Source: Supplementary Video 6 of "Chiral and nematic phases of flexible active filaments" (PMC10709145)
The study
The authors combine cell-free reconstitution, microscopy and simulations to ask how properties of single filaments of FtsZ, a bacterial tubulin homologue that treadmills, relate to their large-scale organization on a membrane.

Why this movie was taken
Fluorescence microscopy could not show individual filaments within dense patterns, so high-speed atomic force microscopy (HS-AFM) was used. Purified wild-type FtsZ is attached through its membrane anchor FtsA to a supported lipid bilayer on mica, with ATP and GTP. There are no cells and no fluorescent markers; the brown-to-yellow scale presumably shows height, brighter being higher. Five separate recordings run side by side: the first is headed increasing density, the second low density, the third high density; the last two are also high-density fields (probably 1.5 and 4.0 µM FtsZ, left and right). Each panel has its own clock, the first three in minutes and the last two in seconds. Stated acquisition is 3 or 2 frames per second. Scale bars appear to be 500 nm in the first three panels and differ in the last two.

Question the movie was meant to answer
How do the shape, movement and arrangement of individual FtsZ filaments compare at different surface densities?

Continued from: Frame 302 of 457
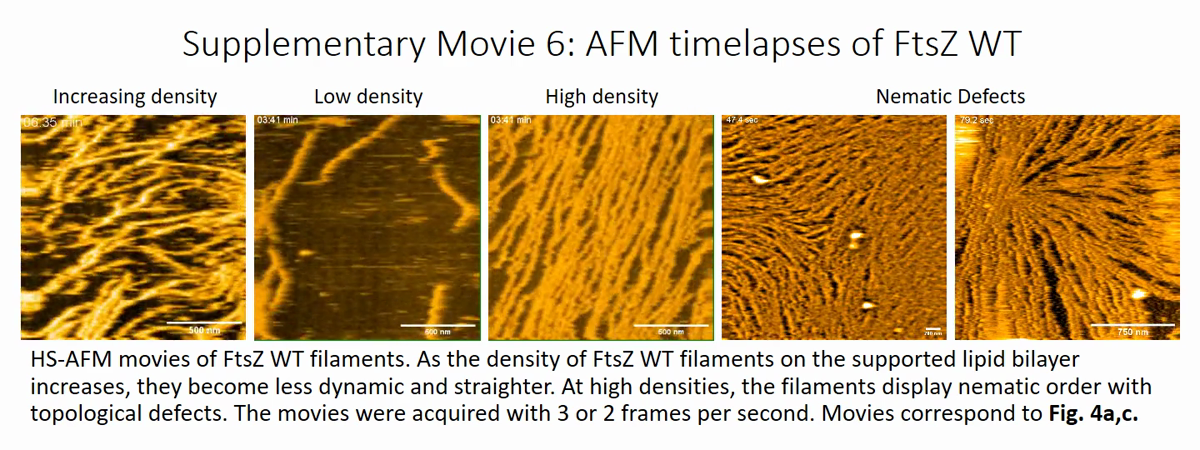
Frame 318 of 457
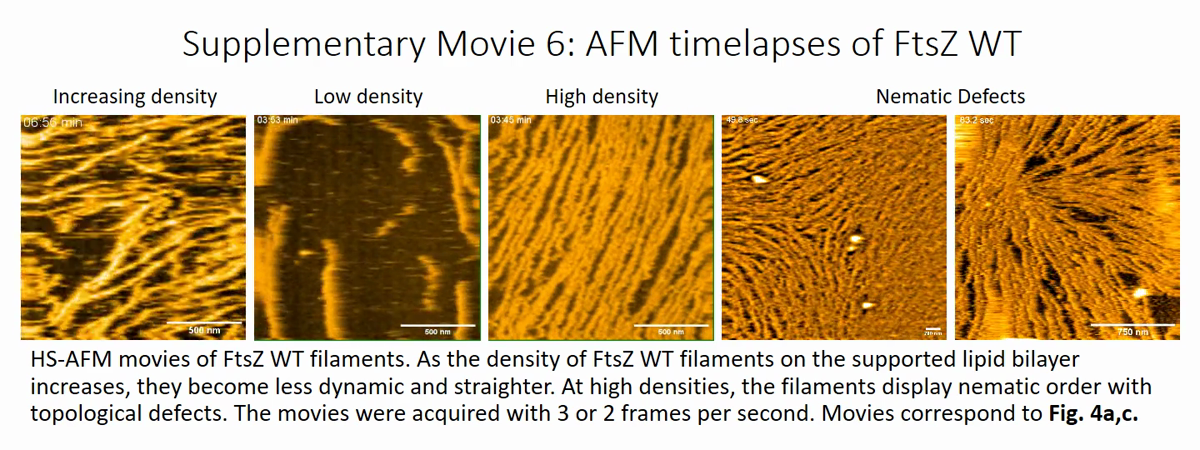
FtsZ in the increasing-density field is splitting into neighbouring groups with different directions. From 6:42, filaments in one half gather into steep diagonal bundles, while those beyond them lie at a shallower angle. By 6:46 membrane next to the bundles is largely bare, and by 6:50 they are thick and multistranded. Small hooks and partial loops occupy this space at 6:52 and are mostly gone by 6:56, though the diagonal survives. Lateral contacts probably help the bundles keep direction as strands change, while filaments in the gap are free to curl and are quickly lost. The two directions differ only modestly, so alignment across the whole field barely falls.

Low-density filaments also bend where unconfined: an arch lengthens between 3:45 and 3:47, then shortens by 3:49. A long filament can be followed from about 3:45 to 3:52 as it swings sideways across the bare membrane to lie along neighbours, leaving only shorter pieces nearby at 3:53. Long filaments are thus less short-lived than short ones, even without crowding.

The high-density recording stops advancing at 3:45, so its later stillness is no evidence of stability. The left nematic junction and right fan core persist; modest narrowing around the latter is uncertain because contrast varies.

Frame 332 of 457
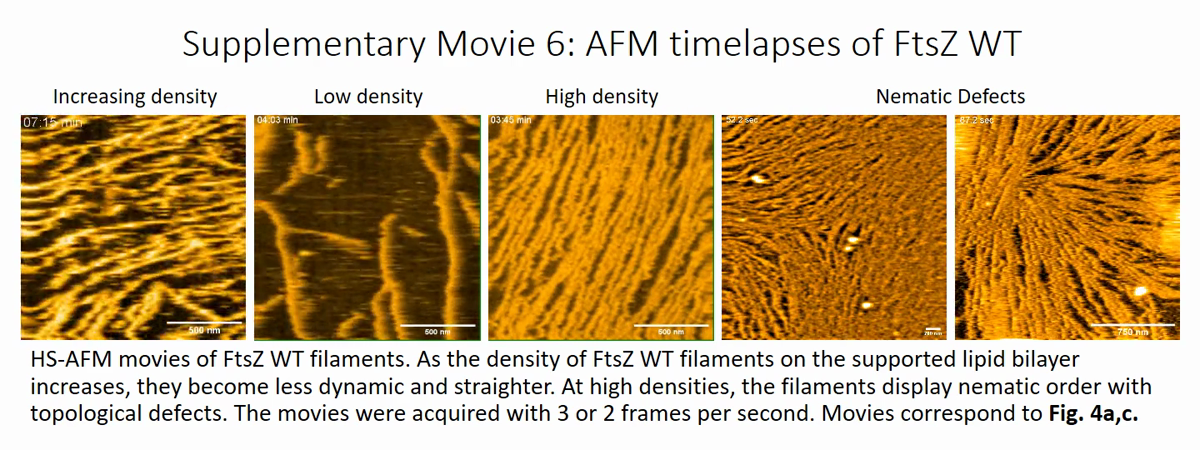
FtsZ in the increasing-density field reaches durable field-wide alignment as its two directions merge into a shallower, more widely shared course. The thick, steep bundles of 6:56 lean over by 7:03 and loosen into separate, side-by-side strands by 7:05–7:08. Shallow, gently arched filaments then occupy most of the field at 7:12–7:15, leaving a steep group only along one edge. Overall alignment has climbed to about 0.83 on a 0–1 scale, against about 0.94 in the high-density field. Filaments growing or swinging into the gap probably align with the larger shallow group. In simulations of treadmilling FtsZ, misaligned filaments stop growing against neighbours and dissolve while aligned ones last (PMC11473364); selective loss of steep filaments here would look the same as turning.

Low-density filaments make contacts without gaining a common axis. Two meet at a sharp angle at 3:57, and by 4:03 a side strand runs from one long filament toward its neighbour across still-bare membrane. True branching cannot be distinguished from overlap.

The left nematic junction and right fan core persist. By about 87 s, a broad opening beside the fan core is divided into slits, probably by filament infilling. The high-density recording remains stopped.

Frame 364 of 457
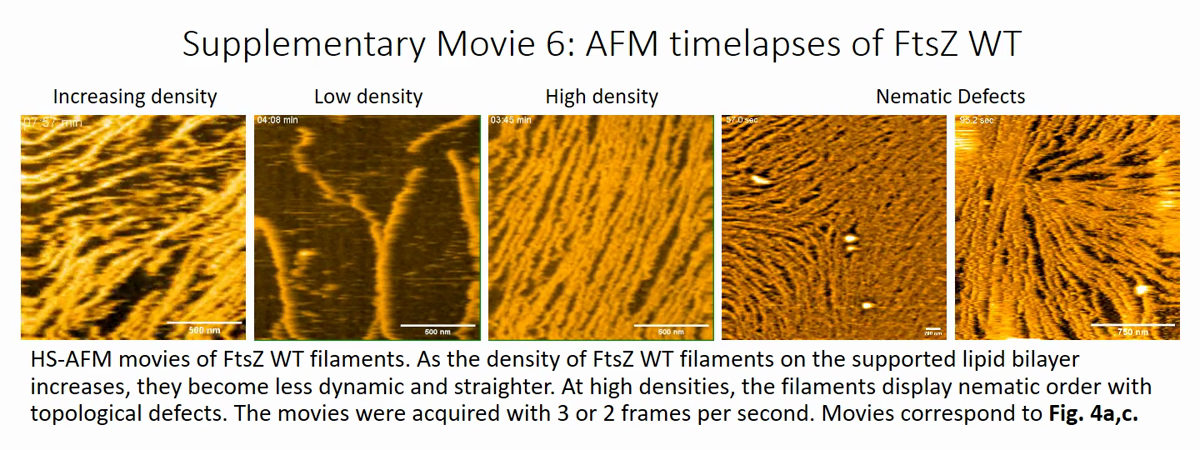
FtsZ in the increasing-density field packs more closely while its common course leans slowly steeper, by about 10–15 degrees from 7:15 to 7:57. Oblique filaments spread from 7:21, are partly disrupted at 7:29, and arch side by side by 7:36–7:42, with bare membrane separating them from a looser, shallower group. By 7:50 filaments cross much of that gap, and parts of the array are packed almost as closely as in the high-density field. A cleft reopens within it by 7:57, yet its borders keep the diagonal. Coverage rises gradually over this time while alignment holds, so more bound protein probably gives each filament more neighbours to hold and guide it. Local loss no longer erases direction, although regional redistribution could also raise packing here.

In the low-density field, two filaments meet in a Y by 4:07, but that recording stops at 4:08, so its later persistence says nothing about stability.

The left nematic junction holds to 57 s. Long openings re-form beside the right fan core by about 93 s and remain at 95 s, so the infilling was again reversible.

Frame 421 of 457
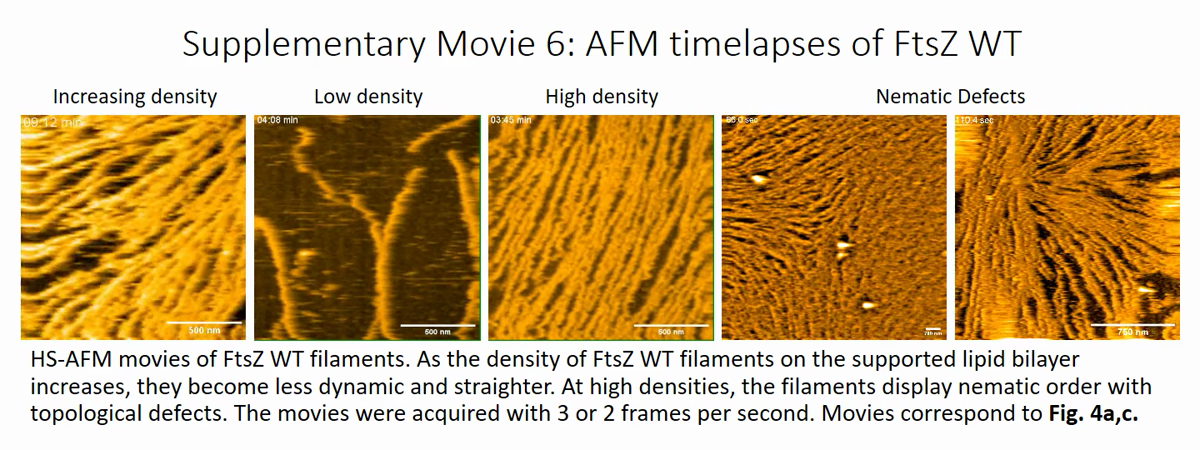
FtsZ in the increasing-density field keeps its shared direction through this interval, but how much more crowded it became cannot be read from the pictures. Between consecutive scans at 8:06 and 8:08, bare membrane shrinks from about a fifth of the view to a twentieth while the filaments also become broader and blurrier. A change at the tip, in the imaging, or an unmarked break in the recording explains that better than filaments filling the field in about a second. Direction is safer evidence, because it does not jump. Filaments splay smoothly from shallow to steep across the field rather than crossing, and from 8:09 to 9:12 their mean course leans only a few degrees steeper. Clefts open at 8:22 and 8:59, then narrow or shift without turning the array. Neighbours probably block swinging and guide replacement filaments along the existing axis. Together with the gradual rise in coverage before 8:06, this supports the link between crowding and slower reorientation, though subunit turnover itself remains unseen. The common flattening along one edge is probably scan distortion, not curvature.

The left nematic junction persists to 66 s. In the right field, the openings closest to the fan core narrow by about 108 s, while broader gaps lie farther out at 110 s. Filaments have probably filled in near the core as free space shifted outward, although contrast varies.

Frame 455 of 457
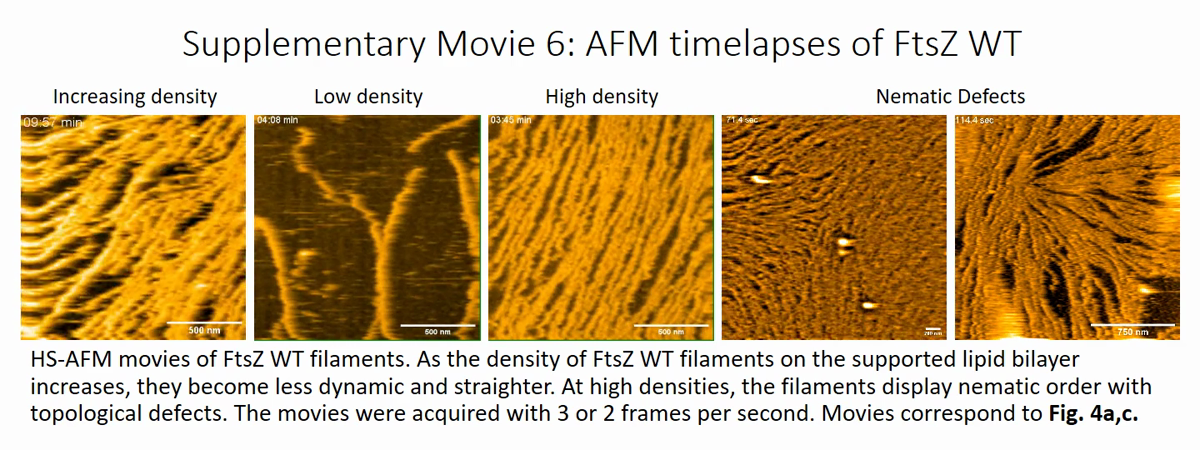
FtsZ in the increasing-density field keeps its shared direction while gaps open and heal within it, to 9:57. Its mean course leans steeper only slowly, by roughly 10 degrees since 8:09. Along the looser side, a curved cleft opens by 9:42 and widens by 9:49, when small holes also appear in the dense array. By 9:57 filaments occupy much of the cleft and most holes have closed, leaving a long steep bundle along the general diagonal. Growth or sideways packing could fill these gaps; surviving neighbours probably guide the replacements. The bundle still bends where support is loose, so this field only partly resembles the high-density one: its direction is durable, but straightness and packing remain uneven.

The left nematic junction persists to 71.4 s. In the right field, a long cleft opens beside the surviving fan core before the recording stops at 114.4 s. Overall, crowding clearly slows reorientation, but slower treadmilling remains untested because subunits are not resolved.

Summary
FtsZ subunits form polar filaments that FtsA tethers to the membrane. GTP-driven turnover is known to remodel them, while contacts with neighbours probably limit how far they can bend or swing. In the low-density field, filaments stayed separate and often curved until recording stopped at 4:08; short pieces changed between scans 0.7 s apart, while long filaments and bundles could be followed for about 10–20 s as they swung, joined and parted. The increasing-density field began as scattered filaments and streaks. Long side-by-side groups appeared around 4:09–4:22, then arched, crossed and dispersed, with loops at 5:41 and 6:15. From about 5:00 alignment rose, with setbacks, to a plateau by about 7:00 that lasted to 9:57, while the common course slowly steepened and clefts opened and healed. An abrupt broadening of the image at 8:08 is probably an imaging change or a break in the recording. High-density filaments kept one axis to 3:45 as the lanes between them shifted. In the left nematic field, a −1/2 defect where three domains meet persisted to 71.4 s. In the right one, a three-sided −1/2 defect and a neighbouring +1/2 defect annihilated at about 30–34 s, leaving one +1/2 fan core to 114.4 s while openings beside it closed and reopened.

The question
Partly answered. Sparse filaments are more often bent, lack a common axis and soon lose their local direction (low density, frames 210, 259, 318). Crowded filaments are straighter, nearly parallel and keep their direction for minutes (high density, frames 1, 210, 259). The increasing-density field links these states, from scattered filaments (frame 1) through unstable groups (210–259) to lasting but uneven order (332, 364, 421, 455). The nematic fields show that dense order also contains curved paths and defects. Slower reorientation is clear. Position is much less stable: lane patterns in the high-density field are largely lost within about 6 s. Slower treadmilling is not shown, because subunits and polarity are unresolved. Straightness was judged by eye, and coverage is approximate and unreliable after 8:06. Tip force could remove or move weakly held filaments, but in the paper's recordings of FtsZ L169R, a mutant with reduced GTPase activity, sparse filaments stay recognisable for tens of seconds under the same kind of scanning. Tip force alone is therefore an unlikely cause, though scan settings differ.

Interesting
1. The right nematic field loses a pair of opposite defects in about 30 s, while a three-sided hole in the L169R recordings remains open, though reshaped, for about 130 s. Other work reports that such defects do not resolve in this mutant and attributes healing to treadmilling that dissolves misaligned filaments (PMC11473364). The annihilation is clear; its cause, and whether a single case is typical, are not. The wild-type −1/2 junction in the left field also persisted, so a nearby partner may matter as much as turnover. Following many defect pairs at graded GTP hydrolysis rates would test this.

2. Gaps in crowded arrays heal along the existing axis, as at 2:58–3:09 in the high-density field and 9:49–9:57 in the increasing-density field. Neighbours may template replacements, or misaligned newcomers may dissolve. I am confident of the refilling, moderately of guidance. The first gap lay beside an adherent particle, so it may not be a spontaneous break. Tracking filament ends and sideways motion could separate growth from sliding; varying scan force would test tip effects.

3. At intermediate crowding, filaments briefly form loops about 400–500 nm across (5:41, 6:15). Intrinsic curvature may close them where space allows, with neighbours later suppressing them. The loops are visible, but single closed filaments are not established. Loop frequency and size could be measured across fixed densities and in FtsZ variants with altered curvature or lateral contacts.

